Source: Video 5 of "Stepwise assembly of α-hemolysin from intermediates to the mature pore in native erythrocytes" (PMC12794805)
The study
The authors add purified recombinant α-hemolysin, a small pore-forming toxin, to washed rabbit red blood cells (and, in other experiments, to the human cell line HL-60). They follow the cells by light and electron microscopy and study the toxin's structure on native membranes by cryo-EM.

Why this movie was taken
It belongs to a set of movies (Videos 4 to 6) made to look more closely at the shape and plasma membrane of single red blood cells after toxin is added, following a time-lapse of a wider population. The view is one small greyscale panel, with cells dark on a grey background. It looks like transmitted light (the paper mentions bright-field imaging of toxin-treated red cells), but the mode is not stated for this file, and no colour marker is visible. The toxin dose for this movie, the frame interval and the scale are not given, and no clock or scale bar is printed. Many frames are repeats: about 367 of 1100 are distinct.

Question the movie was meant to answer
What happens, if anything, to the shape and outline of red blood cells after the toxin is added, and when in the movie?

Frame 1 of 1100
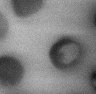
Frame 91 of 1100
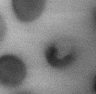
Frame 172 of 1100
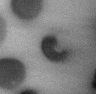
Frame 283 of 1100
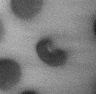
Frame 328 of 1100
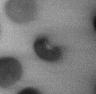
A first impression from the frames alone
The lysing cell loses haemoglobin without the narrowing and darkening expected if a disc first became a sphere. Seen: the cell loses a blunt corner by about frame 170. It then keeps the same visible width and shade until pigment loss begins near frame 290, and it stays as broad while emptying. Known: a disc that swells to a sphere at fixed membrane area has a smaller projected diameter and a denser centre before colloid-osmotic lysis. Inference: the cell may leak before it is fully sphered, perhaps through locally damaged membrane, or it may already have been near-spherical and only turned. Either reading would change how the route from a small pore to haemoglobin loss is understood.

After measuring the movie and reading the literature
An already rounded blood cell loses its pigment
One toxin-treated red blood cell, and a similar one in a second movie, lost haemoglobin without first narrowing measurably, but both were already round with no central dimple, so neither shows a disc leaking before it swelled into a sphere.

A red cell starts as a dimpled disc. Pores that pass ions but not haemoglobin should make it swell into a narrower, thicker sphere before its membrane gives way. The first reader saw a cell empty without narrowing and asked whether it leaked too early.

The tests that would settle this cannot be run: no height or volume is available, and 0 of 2 lysing cells was followed from disc to sphere to pigment loss.

The description holds. The cell, cropped by the top of the view, loses a blunt corner and is a clean circle by about frame 145. Its width does not shrink before fading: about 30 pixels at first, 31-32 later. Absorption holds at 0.63-0.66, then falls from frame 280 with a time constant near 80 movie frames. While emptying it stays at least as broad, and one method makes it up to 10% wider. A round cell in Video 6 also fades without measurable prior narrowing. I withdraw my earlier claim that it narrowed: a control cell varies as much.

The inference of leakage before sphering needs a disc at the start, and 0 of 2 cells shows one. Both were round and lacked a pale centre. The Video 5 cell's absorption peaked at its centre by frames 60-110, while discs in these movies have a pale centre. By half-level both cells are 0.81-0.86 of the disc in their own view. One Video 4 disc that rounded fell to 0.85 of its width, but it did not lose its pigment, so it shows only that narrowing is detectable. I infer, at about 0.6, that the Video 5 cell was already near-spherical and lysed in the ordinary way.

Evidence against is real. By edge gradient the same cell is 0.95 of the disc. It lost its corner without narrowing. It is wider than its lower-left neighbour later, and its flat-topped profile fits a disc better than a sphere, though a round control does too. Shade cannot decide: cells darken from left to right and some are clipped. Early leakage or a mere turn is not excluded.

The paper reports prehaemolytic leakage by electron microscopy, protrusion, distortion and bulk lysis, but nothing I opened traces a single cell's pigment and width. The nearest paper opened, PMC10097772, shows single red cells swelling to spheres before haemoglobin loss after electroporation. What is left is two descriptive fades under another toxin. Full-field raw frames and volume imaging would decide.

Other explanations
(a) Partly swollen, still flattened cell, seen face-on, that leaks before full sphering: about 0.15. For: the 0.95 ratio, flat-topped profile, no narrowing while rounding. Against: no dimple, centre-high profile, steady circle for 135 frames. Height untested. (b) Tilted or irregular cell that only turned during frames 1-145; true shape unknown: about 0.15. For: corner lost at unchanged width. Against: stable circle afterwards. (c) Crop, focus or display hiding a real change: about 0.1. For: crop throughout, blur, disagreement of up to 10% between width methods during fading. Against: methods agree on no narrowing before fading, and the lower-left cell keeps its contrast. Widening during fading could be an emptied sphere relaxing to a flatter ghost, or defocus; untested. Shade is weak evidence: cells darken left to right in Videos 4-6 and some are clipped.

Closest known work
Nearest: PMC10097772 (passages opened): electroporated single red cells swell to a smooth spherocyte at a critical volume, then lose haemoglobin. Same: single-cell video, round cell before pigment loss. Differs: electroporation, fast jets and contraction; here slow fading with no lasting contraction. PMC8778525 (passages opened): E. coli haemolysin, slight shrinkage then swelling coupled to haemolysis, by population measures. PMC3705273 (passages opened): the same toxin, shrinkage then swelling and lysis. PMC5666378 (passages opened): S. aureus alpha-haemolysin on rabbit red cells, bulk haemolysis and the colloid-osmotic argument. Left as new: only two descriptive single-cell fades under alpha-haemolysin without prior narrowing; the mechanism is not new. I found no paper showing alpha-haemolysin lysing a non-spherical cell, but the search covers titles and abstracts of open papers only.

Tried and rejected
Withdrawn: narrowing of the Video 6 cell from 29.7 to 27.0 px before lysis. A lower-arc remeasurement with a control gave 30.0 to 30.4 px by half-level and 28.4 to 27.7 px by gradient, inside the control cell's spread. Withdrawn: that cells followed through narrowing then lost pigment; none was. Sphere-versus-disc profile: does not discriminate. Sigmoid-disc fits during fading: radius and blur rise together. Free profile-term fit: degenerate. Shade as thickness: gradient and clipping. Video 4 upper-left cell as a replicate: blurs as it vanishes. Automatic Video 4 areas: merged neighbours. Video 5 central cell as later reference: methods disagree.

